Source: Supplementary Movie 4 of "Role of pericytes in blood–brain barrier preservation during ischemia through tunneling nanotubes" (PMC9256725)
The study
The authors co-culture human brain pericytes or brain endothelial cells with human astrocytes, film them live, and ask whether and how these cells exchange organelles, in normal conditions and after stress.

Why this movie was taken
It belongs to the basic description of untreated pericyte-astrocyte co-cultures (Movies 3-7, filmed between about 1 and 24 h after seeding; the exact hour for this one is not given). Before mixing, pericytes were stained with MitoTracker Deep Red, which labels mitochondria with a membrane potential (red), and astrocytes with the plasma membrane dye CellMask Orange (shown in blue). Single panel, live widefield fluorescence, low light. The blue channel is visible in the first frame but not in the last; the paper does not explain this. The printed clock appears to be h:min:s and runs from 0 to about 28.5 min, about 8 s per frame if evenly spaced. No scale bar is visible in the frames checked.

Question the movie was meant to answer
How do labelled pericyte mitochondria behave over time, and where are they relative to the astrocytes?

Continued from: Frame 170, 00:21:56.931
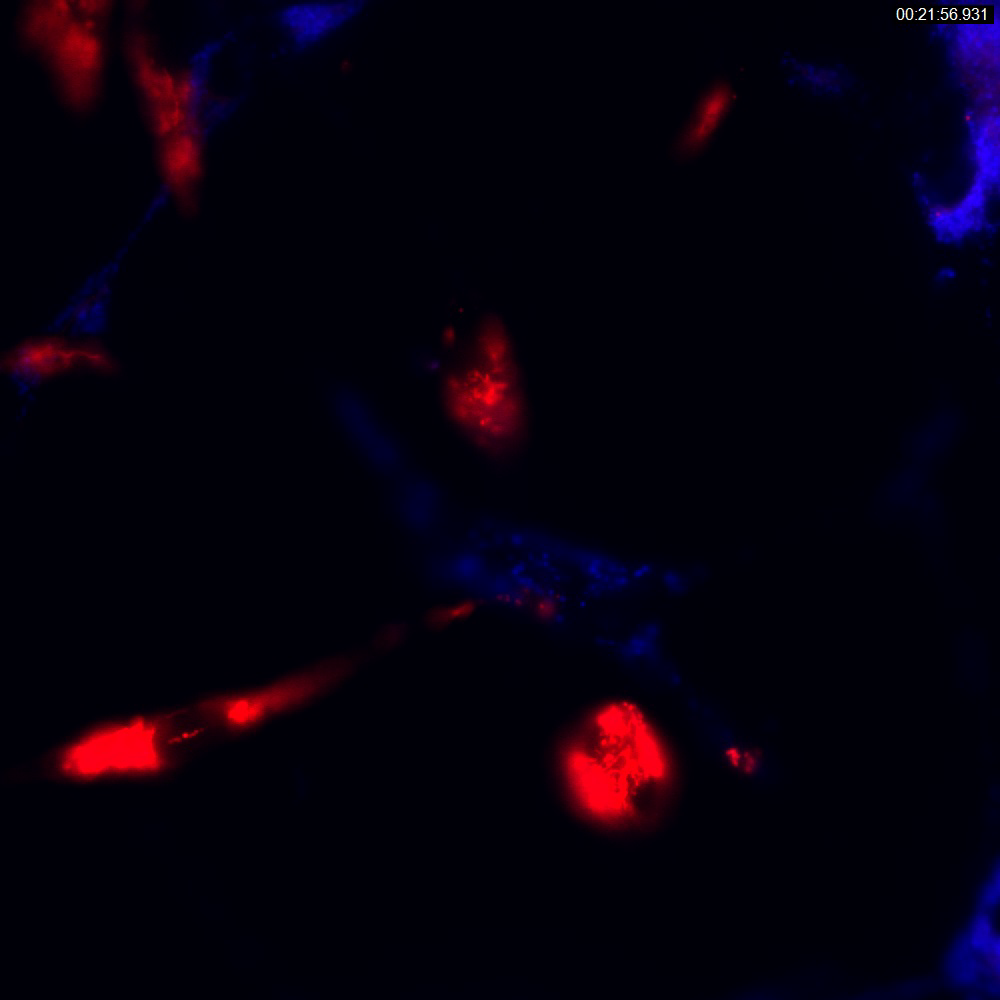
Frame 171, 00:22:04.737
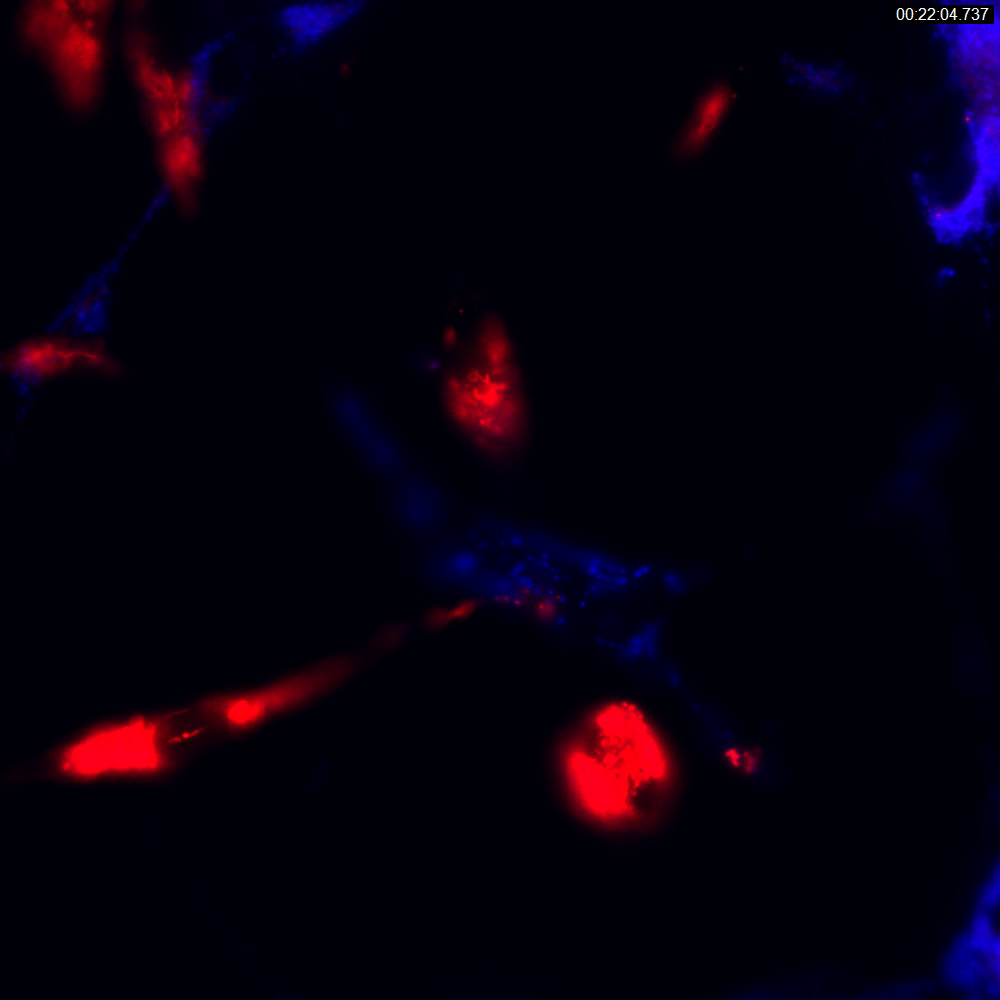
The elongated pericyte holds its mitochondrial arrangement over these 8 s, and none visibly passes to the astrocyte. The bright segment at the contact keeps its position, and the row of small puncta beyond it and the brighter body over the astrocyte also stay put.

Behind that segment, the dim MitoTracker patch now seems to blend into the stretch reaching forward from the cell body, so only the gap ahead of the patch remains clear. All cells brighten together by 10 to 20% in this step, in both labels, and the pattern along the process is otherwise unchanged. The blending therefore reflects weak signal becoming visible, and the separate pools of the last minute were probably joined by dim mitochondria all along. The thin strand along one edge of the presumed nucleus shows again for the same reason, which suggests that the narrow path seen there earlier persists.

The cluster at the far end of the astrocyte's process does not advance, so its outward creep is slow or intermittent.

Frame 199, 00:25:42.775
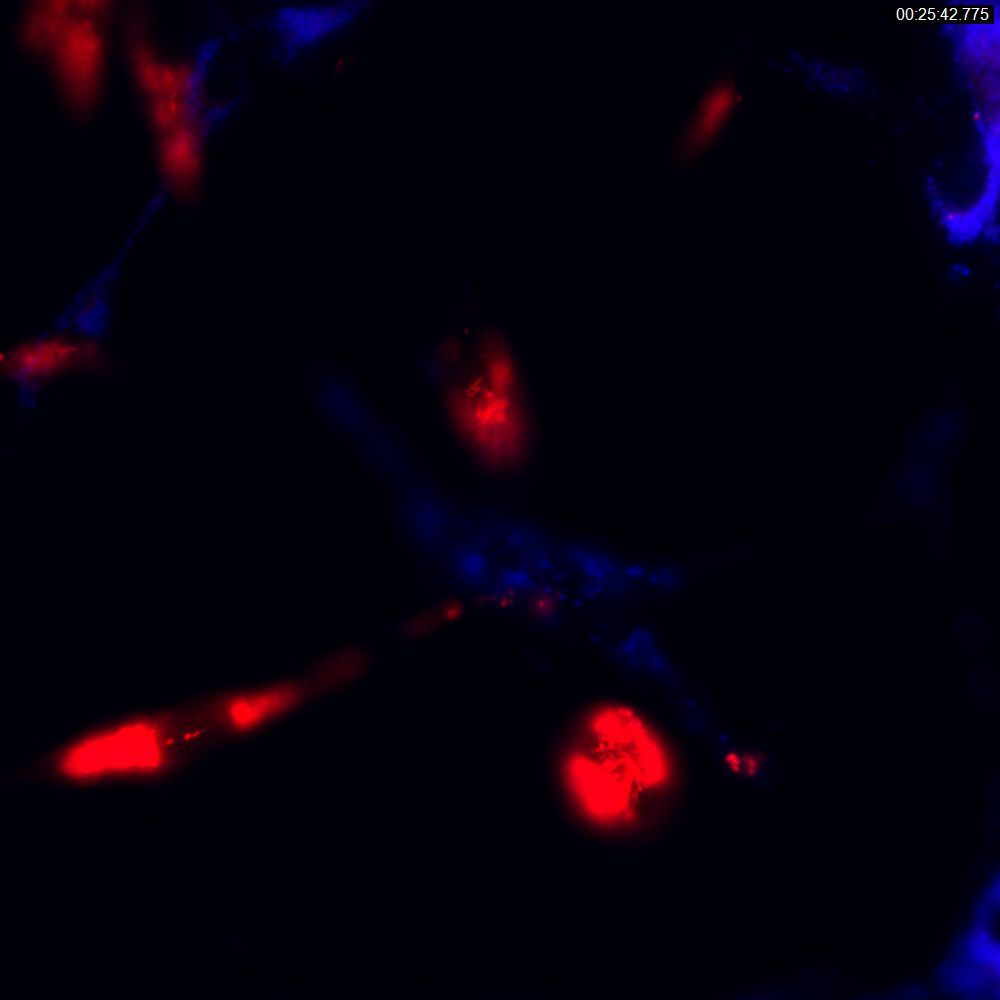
The elongated pericyte draws its tip mitochondria back from the astrocyte again, while mitochondria near its nucleus spread forward. The segment at the contact recedes slightly and concentrates into a bead at its leading end, trailed by a dim tail toward the cell body. The cluster ahead of the nucleus lengthens into the process, but a gap still separates the two pools and the cell body barely advances.

Beyond the bead, the nearest pair of puncta moves back toward it and fades into a weak streak. A tight group of three, which lay beside the bright body over the astrocyte, separates from it and moves toward the pericyte by about an eighth of the rounded pericyte's width. The body stays put and nearby CellMask puncta shift much less, so the group is probably drawn along a pericyte extension overlying the astrocyte, not carried by endosome traffic. The direction is again opposite to delivery, and none visibly crosses.

A distant, strongly CellMask-labelled astrocyte pulls its curved margin away from the central cells, and at least two MitoTracker puncta within its outline move with it. The astrocyte is probably carrying them, inside or on its surface; their origin is unseen. The pericyte above the central astrocyte shifts toward that astrocyte, probably migrating.

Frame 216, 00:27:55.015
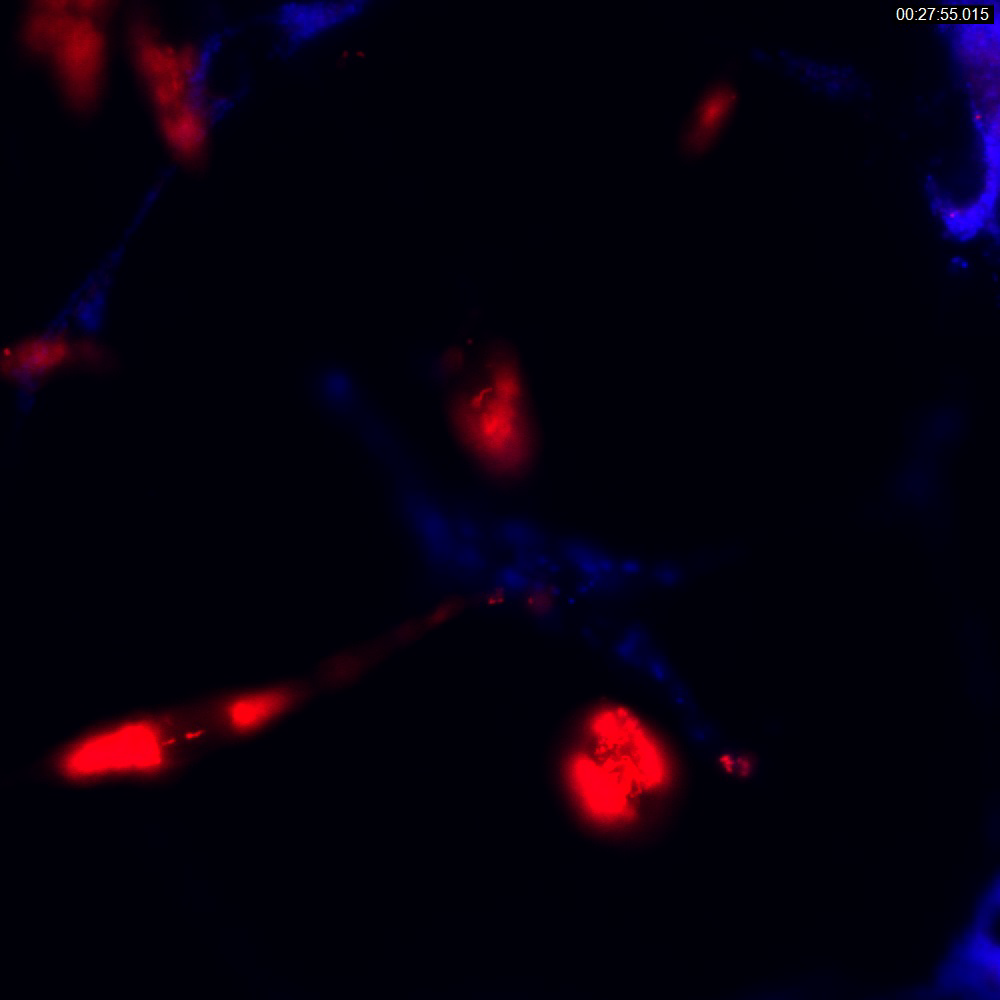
The central astrocyte now shifts toward the elongated pericyte and carries its MitoTracker-positive contents with it. The nearest CellMask puncta, the body and the cluster at the end of its process all move the same way together, so the astrocyte is probably contracting or pulling on its adhesions. This is the best evidence yet that the body is held by the astrocyte, inside or on its surface.

The group of three puncta moves at a similar rate and closes on the pericyte, so in this interval it may simply ride with the astrocyte. In the pericyte, the bead draws slightly back and stretches into a blurred thread, while the gap behind it fills, restoring a faint, nearly continuous MitoTracker path from the cluster ahead of the nucleus to the astrocyte's edge. A weak trace reaches almost to the puncta at about 27:30. Mitochondria are probably sliding past one another along microtubules, with or without fusion. None visibly crosses.

The pericyte above the astrocyte keeps approaching, its small outlying punctum following, which supports whole-cell migration. Further off, another pericyte withdraws its tapered end, and the end of a thin CellMask strand follows, suggesting that the two cells adhere there.

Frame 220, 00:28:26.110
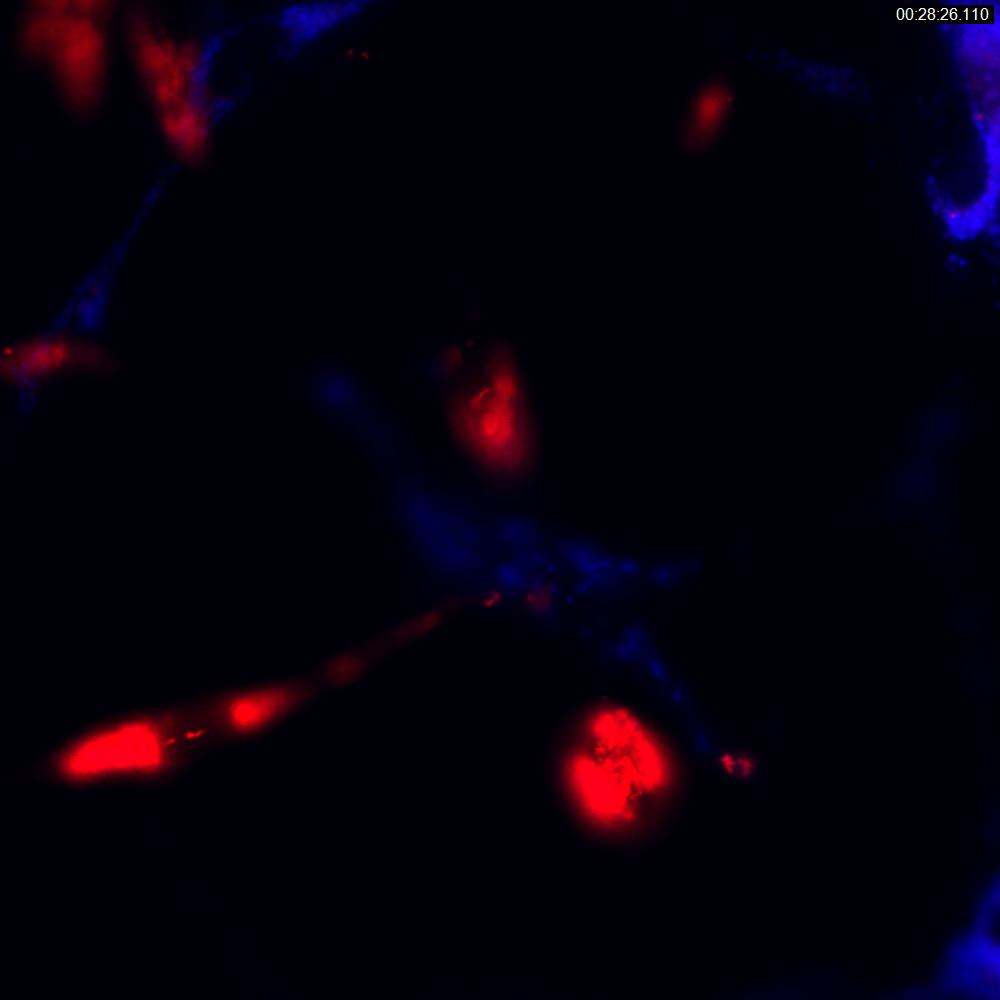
The elongated pericyte regroups the mitochondria in its process again and delivers none visibly to the astrocyte. Over these 31 s the dim mid-process patch gradually condenses into a rounder swelling, while the bright front of the tip thread steps slightly back toward the cell body, leaving only a faint trace ahead of it. The path again looks like separate pools joined by weak stretches. Mitochondria are probably bunching and sliding under opposing kinesin and dynein pulls. The whole field also dims by about an eighth at the start of the interval, which hides some of the weak links.

Beyond the thread, the group of puncta now looks like one short, curled MitoTracker strand, so they may be parts of a single mitochondrion rather than several. It stays at the astrocyte's edge, apart from both the thread and the body. It lies clearly nearer the pericyte than three minutes ago, but whether it is in an unlabelled pericyte extension or in the astrocyte remains open.

The body is now a dim haze with one small bright dot, so its MitoTracker signal has weakened or left focus. The pericyte's cell body and the cluster at the end of the astrocyte's process barely move.

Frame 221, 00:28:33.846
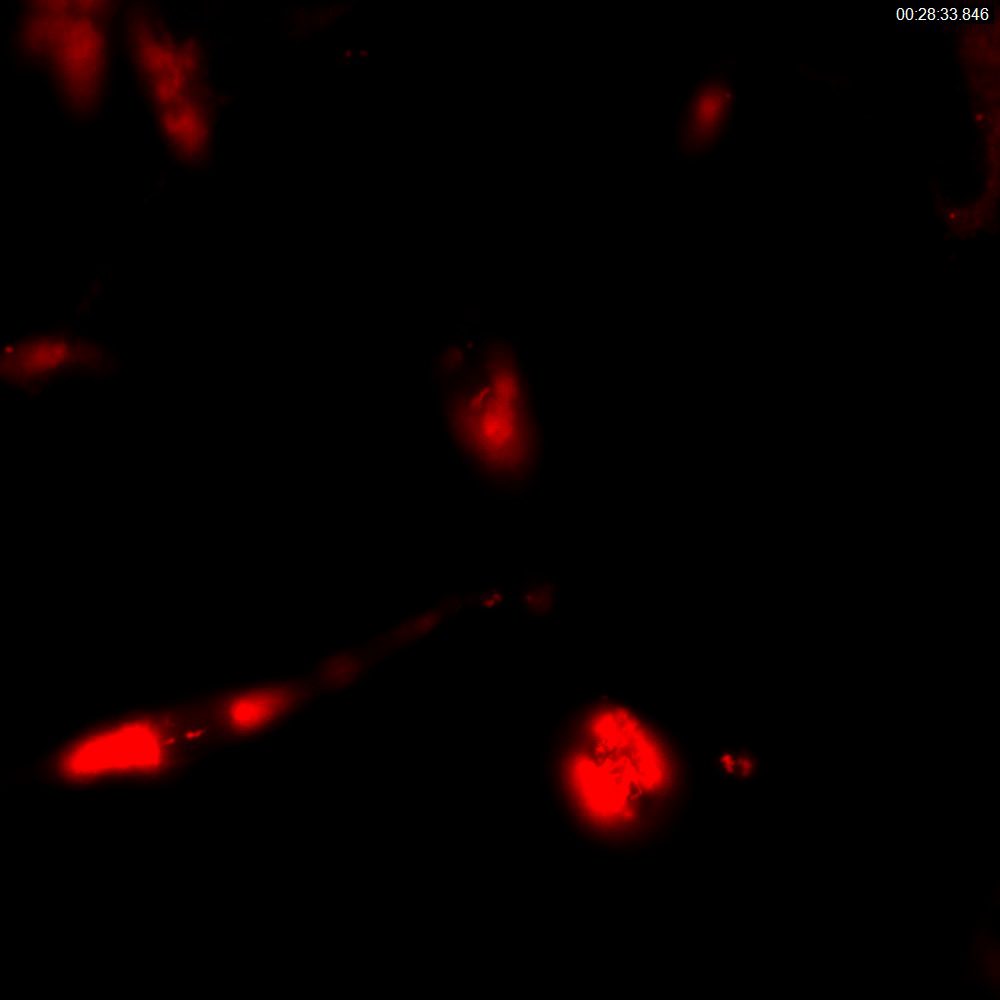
The pericytes hold their mitochondria nearly still over these last 8 s, and none visibly passes to the astrocyte. CellMask disappears from every astrocyte at once while the MitoTracker pattern persists, so the membrane channel is probably missing from this frame rather than the dye or cells being lost.

The distant, strongly CellMask-labelled astrocyte still shows a faint, diffuse outline in the MitoTracker signal. The weakly labelled central astrocyte shows almost none, which suggests CellMask bleed-through, although leaked MitoTracker taken up by the astrocyte is possible. The puncta in the distant astrocyte stand out above this haze. The body over the central astrocyte and the cluster at its process end also remain clear, so bleed-through alone is an unlikely explanation for them. They probably hold MitoTracker-labelled material, whose origin and position inside or on the astrocyte remain open.

Near the pericyte tip, the curled strand again resembles touching puncta, so a single mitochondrion is not established.

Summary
Pericytes keep polarised, MitoTracker-labelled mitochondria in networks that they continually rearrange, probably by kinesin and dynein pulling along microtubules. One elongated pericyte reaches an astrocyte's edge at 0 min with a thin, mitochondria-bearing process. Its mid-process mitochondria creep toward the astrocyte in the first two minutes, then gather (about 7 min), split (10.5 min), withdraw, advance and regroup through 28.5 min, with no sustained delivery. A fine MitoTracker line touches the astrocyte's margin at 10.5 min, and the tip mitochondria then recede from about 13 to 17 min. Later, movement at the contact runs backward: at about 20:30 a punctum at the astrocyte's margin moves back and joins the pericyte's thread, and from about 21 to 26 min others leave the flank of a MitoTracker body over the astrocyte and move toward the pericyte. After that the astrocyte itself shifts the same way, carrying the body. The pericyte's cell body creeps forward, clearest from about 8 to 21 min, and then nearly stops, as its rear thins, probably by actomyosin-driven retraction. The pericyte above the astrocyte also migrates toward it. Brightness of both labels steps up or down together several times and focus drifts, so some apparent merging, splitting and loss of network detail is optical. CellMask is missing at 28:33.

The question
The movie answers this partly. Most labelled mitochondria stay inside pericytes, moving slowly in both directions and changing grouping over minutes. In the elongated pericyte they reach the astrocyte's margin (0 and 10:30), then lie just short of it while small puncta remain at the edge, at least one of which returns to the pericyte. A separate body overlies the astrocyte from 0 min, and another cluster lies near the end of its process. No frame shows a mitochondrion leaving a pericyte and entering an astrocyte; the only outlying puncta whose travel can be followed at the contact go the other way. Widefield overlap cannot separate inside from surface, and MitoTracker alone cannot exclude fragments or transferred dye. Transfer before filming remains possible.

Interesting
1. A punctum at the astrocyte's margin rejoins the pericyte's mitochondria (20:07 to 21:10), and a group beside the body follows part of the way. Pericyte mitochondria over an astrocyte can therefore still belong to the pericyte, and a snapshot would score them as transferred. I am fairly sure of the movement; a retracting, unlabelled extension is the likely cause. Label pericyte membrane and microtubules, then inhibit myosin II or dynein separately.

2. The puncta near the tip, in the distant astrocyte and at the process end stay sharp at 28:33, when most spread pericytes are blurred. The rounded pericyte also shows sharp strands, so the focal plane has probably risen, placing these puncta high in or on astrocytes. Meanwhile the body over the astrocyte falls to roughly a third of its starting signal, far more than the cluster at the process end. Departing puncta, defocus and loss of membrane potential could each contribute. Confidence is moderate for focus, low for the cause of dimming. Confocal stacks with a genetically encoded pericyte mitochondrial marker and surface-accessible quenching could test position and identity.

3. Astrocytes carry MitoTracker-positive material: puncta follow the distant astrocyte's margin (22 to 26 min), and the body moves with the central astrocyte's CellMask puncta after 25:42. It may be pericyte-derived mitochondria, or organelles that took up dye; in astrocyte-neuron cultures MitoTracker, including Deep Red, passes between cells without mitochondria (PMC13030966). Co-movement is moderately sure; origin is unknown. Combine that marker with astrocyte endosome labels, and give astrocytes conditioned medium from stained pericytes as a dye-leak control.

